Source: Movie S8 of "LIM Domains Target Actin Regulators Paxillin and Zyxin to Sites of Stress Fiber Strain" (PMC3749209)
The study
The authors film live mouse fibroblasts to study stress fiber strain sites, short regions where a contractile actin bundle spontaneously thins and lengthens. They ask how the LIM-domain adaptor proteins zyxin and paxillin behave there, and which parts of each protein matter. Cells are left unperturbed on fibronectin-coated glass.

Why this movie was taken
It tests a truncated zyxin, ZyxNT (GFP-tagged), which keeps the N-terminal region but lacks the LIM domains. Full-length zyxin is imaged in the same cell for comparison; its tag is probably mCherry, and the cells are probably zyxin-null fibroblasts, as in the companion experiment, but neither is restated for this movie. Spinning disk confocal, 60X lens, greyscale. The labels indicate two stacked strips of the same small region: Zyxin above, ZyxNT below. Brightness reports the amount of each tagged protein. Frames are 10 s apart; the printed clock (min:s) runs from 00:00 to 08:20. No scale bar is visible.

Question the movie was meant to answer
How does zyxin without its LIM domains distribute over time at a strain site, compared with full-length zyxin?

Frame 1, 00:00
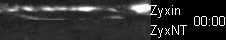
A fibroblast pulls on its substrate through stress fibers, contractile bundles of actin, α-actinin and myosin II anchored at their ends by focal adhesions. When a stretch of bundle weakens, myosin pulling elsewhere along the fiber lengthens and thins it, creating a strain site. In earlier work, zyxin reached such sites within seconds through its three C-terminal LIM domains, and its N-terminal region then brought in VASP and α-actinin for repair (PMC11118565). ZyxNT keeps the repair-partner contacts but lacks the LIM domains, so the experiment asks whether partner binding alone can take zyxin to strained actin.

At the start, full-length zyxin already decorates the fiber as separate, elongated patches, and is densest in a large plaque at one end, probably a focal adhesion. A fainter, thin line of zyxin beside it is probably a neighbouring fiber. The patches could be the usual α-actinin-rich bands or zyxin already gathered at strained segments; without an actin channel or earlier frames, one image cannot decide.

ZyxNT shows no matching patches, even at the presumed adhesion. Its signal is dim and nearly even, with at most a faint ridge along the fiber, only about 10% above its surroundings beside the longest zyxin patch. That fits a largely diffuse cytosolic protein; weak binding, a thicker cell layer or leakage from the bright zyxin channel could make the ridge, and low expression or display scaling could hide more.

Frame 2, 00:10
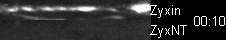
The fiber holds its zyxin pattern over these 10 s: each full-length zyxin patch, the large plaque at the presumed adhesion and the thin neighbouring line keep their places to within the wobble of the measurement. The far-side patches may sit a fraction farther from the plaque, but by no more than the neighbouring line shifts, and no new zyxin patch appears. No strain event can yet be said to start here.

A steady pattern need not mean fixed molecules. In photobleaching of epithelial cells on glass, about 40% of zyxin in focal adhesions was mobile, with a residence time near one minute (PMC8112686), so binding and release are probably in balance here too, although stress fibers may differ. This interval still cannot separate ordinary fiber bands from zyxin already gathered at a strain site; a patch that later grows or fades while its neighbours hold steady would help.

ZyxNT remains dim and nearly even beside these zyxin-rich patches, consistent with weak or no retention on them.

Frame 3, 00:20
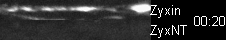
The fiber is beginning to look less quiet than its steady zyxin pattern suggests. Over these first 20 s the patches on the side away from the presumed adhesion have moved slightly farther from it, lengthening the intervening stretch by about 1%, while the plaque and the neighbouring line show no comparable shift. The movement is too small to see reliably in a single 10 s step, but it is not drift of the whole field. Myosin farther along the fiber is probably pulling slightly faster than this stretch can resist. Full-length zyxin is otherwise little changed: the longest patch reaches a little farther from the adhesion, and the faint segment nearest the plaque merely flickers.

ZyxNT still shows no patches along the fiber or at the plaque. The lengthening is so slight, and full-length zyxin has gained so little, that this is not yet a test of whether ZyxNT can respond to strain.

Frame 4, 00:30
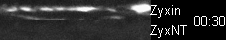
The fiber is yielding slowly along the stretch around the longest zyxin patch. By 30 s the patches on the side away from the presumed adhesion have moved about 2% farther from it, whereas the plaque holds its place and the neighbouring fiber shifts much less. The far end of the longest patch has moved out with them while its adhesion-side end stays put, so the added length probably lies mainly within or beside that patch. Myosin pull therefore already exceeds the stretch's resistance slightly, and with full-length zyxin gaining little, slow lengthening is running ahead of any strong zyxin response. The faint segment nearest the plaque has wavered in earlier frames too and shows no clear gain.

One caution on the neighbouring zyxin line: it seems to run along the lower edge of the cropped strip, so its thinness and gaps may come from the crop and should not be read as breaks in a fiber.

ZyxNT stays dim and nearly even. Strain is still too mild, and the full-length response too small, to test it.

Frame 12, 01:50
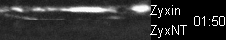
The strain site is now fully active: the fiber is yielding faster along one stretch, and full-length zyxin is loading onto it. Slow lengthening came first. The zyxin patches on the side away from the presumed adhesion were already about 5% farther from it at 01:00, before strong loading, and are about 12% farther now. They moved as a group, while the plaque and the faint segment nearest it hardly moved. The lengthening is therefore concentrated around the longest patch, probably because myosin farther along the fiber is pulling on a weakened stretch.

Between about 01:10 and 01:40 that patch extended in both directions and broadened, reaching the faint segment nearest the plaque, where zyxin signal roughly doubled. Stretching existing zyxin would dilute it, so recruitment, probably from the cytosol, is more likely; display saturation prevents measuring how much the core gained. The plaque lost about 15% of its displayed zyxin at the same time, while the neighbouring fiber stayed nearly constant, so bleaching alone is unlikely. This does not show that the plaque supplied the strain site; unloading of the adhesion is another possibility.

ZyxNT forms no patch here and does not rise where the unsaturated end of the zyxin patch doubles. Beside the saturated core its faint ridge strengthens only slightly, to about 15% above its surroundings, which could be leakage or weak retention. In this first test under marked strain, partner binding alone gives no recruitment comparable to full-length zyxin, consistent with a need for the LIM domains.

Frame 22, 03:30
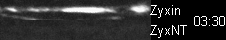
The strain site is still lengthening, but at about half its earlier pace. The zyxin patches on the side away from the presumed adhesion have moved farther off as a group, from about 12% to about 18% beyond their starting distance, and they have done so steadily, with no abrupt stop. The presumed adhesion has stayed in place and the near end of the long zyxin patch has barely moved, so the added length lies mainly within that patch, whose dense core now reaches farther away from the adhesion.

Full-length zyxin has kept the lengthened stretch densely covered, which suggests that loading continued as the bundle extended, although saturation could hide some dilution. At the core's adhesion-side end, where the signal can be measured, zyxin levelled off by about 02:00 and has begun to slip since about 03:20. The slowing fits reinforcement by recruited α-actinin and VASP, but neither is imaged, and falling myosin tension could also explain it. No recoil toward the adhesion is visible, so the lost length has not been recovered.

ZyxNT still forms no patch. Averaging over the minute or so around the zyxin peak shows its faint ridge beside the core slightly stronger than before strong loading, nearly 20% against about 10% above its surroundings. This is tiny beside full-length zyxin and could be leakage from that channel, a denser bundle or weak retention. Delayed strong recruitment is becoming less likely.

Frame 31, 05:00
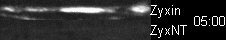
The strain site has entered a slow phase: the fiber still creeps away from the presumed adhesion, but over 90 s the zyxin patches on the far side move only slightly, as a group, at roughly half their previous pace. The saturated core of the long patch shifts the same way with little change in length, so its earlier rapid extension has nearly stopped. Reinforcement or reduced myosin pull could each explain this. The neighbouring zyxin line drifts slightly in the same direction, so some of the movement may be shared by the local actin network.

Full-length zyxin stays dense in the core, suggesting that retention or continued exchange outlasts fast lengthening. Its signal weakens at the patch's adhesion-side end, and the plaque now shows uneven, unsaturated interior texture. Local zyxin loss, photobleaching or a slight focus change could cause this dimming, since the neighbouring fiber dims as well.

ZyxNT shows no patch, only the faint ridge beside the core, still about 15% above its surroundings. A sustained, zyxin-rich site therefore still retains little or no ZyxNT.

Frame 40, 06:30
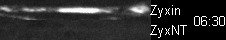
The strain site keeps creeping in its slow phase. Over these 90 s the far-side zyxin patches move about as far from the presumed adhesion as in the previous 90 s, mostly before 06:00, with no recoil. The bundle has probably regained much of its resistance, or myosin pull has eased, but it is not yet fixed in length. The neighbouring fiber's dense segment moves the same way by roughly half as much, so part of this creep is probably shared by the local actin network.

The saturated zyxin core is only about 5% shorter. Its adhesion-side end has moved away from the plaque, but the core's far end and the far-side patches have moved out too, so the core is largely being carried along with the fiber. Behind it, zyxin in the narrow tail dims by about 15%. Unbinding as strain is relieved could explain this, and so could stretching of the tail, but the neighbouring fiber dims by a similar fraction, so bleaching or a focus change may account for most of it.

ZyxNT forms no patch, and its faint ridge beside the core is unchanged.

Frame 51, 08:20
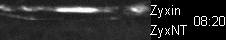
The strain site ends the movie almost stalled and still loaded with full-length zyxin. Over 110 s the saturated core and the far-side patches creep only slightly farther from the presumed adhesion, and the core hardly changes length. In total, the stretch between the plaque and the nearest far-side patches has gained roughly a quarter of its starting length. With no recoil, the lengthened bundle probably holds its load at a new length, through repair or eased myosin pull.

Zyxin keeps fading in the tail on the core's adhesion side, now a faint remnant. The plaque, the neighbouring fiber and the far-side patches dim by similar fractions, roughly a fifth to a third, so bleaching or focus drift may explain much of this, while saturation could hide loss from the core.

ZyxNT never forms a patch: during early slow lengthening, during fast yielding and in the slow phase. Its faint ridge beside the core ends slightly stronger than it began, about 16% against 10% above its surroundings, which leaves room for leakage or weak retention. In this event, the N-terminal region alone gives no accumulation comparable to full-length zyxin, which supports a requirement for the LIM domains. Whether they suffice is not tested here, and ZyxNT's expression level cannot be judged from this strip.

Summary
A fibroblast's stress fiber bears myosin-generated load. When a segment weakens, it lengthens, and in earlier work zyxin recruited α-actinin and VASP to repair it. Here the fiber was already yielding slowly in the first 30 s: the far-side zyxin patches moved about 2% farther from the presumed adhesion while the plaque stayed put. Slow lengthening reached about 5% by 01:00, before strong loading. Full-length zyxin then rose steeply between about 01:10 and 01:40, and lengthening had reached about 12% by 01:50. The pace roughly halved after that (about 18% by 03:30), continued as slow creep, and almost stopped in the last two minutes at roughly a quarter. Between 05:00 and 08:20 the saturated core nearly kept its length but shifted farther from the plaque. At its adhesion-side end, zyxin began to fade from about 03:20 and was near its starting level after 07:10, partly because the core had moved away. No recoil occurred. Repair probably slowed the fiber, though weaker myosin pull could have too. ZyxNT stayed dim throughout, with only a faint ridge along the fiber.

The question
Full-length zyxin accumulates strongly at the strain site and persists, whereas ZyxNT forms no patch at any stage. The key frames are 00:30 (slow lengthening before strong loading), 01:50 (fast lengthening with zyxin loading), 05:00 (slow phase) and 08:20 (end). Averaged over time, ZyxNT's ridge beside the core rises from about 10% to nearly 20% above its surroundings, but not at the unsaturated end of the patch, where zyxin doubles. Leakage from the saturated zyxin channel, a denser bundle or weak partner binding could explain it. The movie answers the distribution question clearly for this event. It only partly answers why: the result supports a need for the LIM domains, but it is one site in one cell, and the strip does not show ZyxNT's expression level. ZyxNT is also not concentrated at the presumed adhesion, so its failure is not specific to strain. Whether the LIM domains suffice is untested here; in the companion Movie S7, LIM-only zyxin does accumulate at a strain site.

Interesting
1. The adhesion plaque loses about 15% of its displayed zyxin between 01:00 and 01:50, just as the strain site loads and while the neighbouring fiber stays nearly constant. A yielding fiber may unload its adhesion, releasing zyxin. Confidence is moderate for this early loss and low for the cause; later dimming is shared with the neighbouring fiber and may be bleaching or focus drift. Traction-force imaging with unstrained control adhesions and unsaturated exposure would test this.

2. From 05:00 to 08:20 the core and far-side patches shift together by similar amounts, so late lengthening may lie in the fading tail between core and plaque. The tail might dim by stretching as well as unbinding. Confidence is moderate for the shift, part of which the neighbouring fiber shares, and low for the cause. Imaging actin and α-actinin, with photobleached marks along the fiber, would locate the strain.

3. Strain centres on the longest zyxin patch, already bright at 00:00, and the fiber was already lengthening in the first frames. The event may therefore have begun before filming, or a previously damaged, incompletely repaired segment may be failing again. This is speculative from one event. Longer recordings could test whether sites recur where zyxin was already enriched more often than chance, and whether slow lengthening regularly precedes strong zyxin loading.

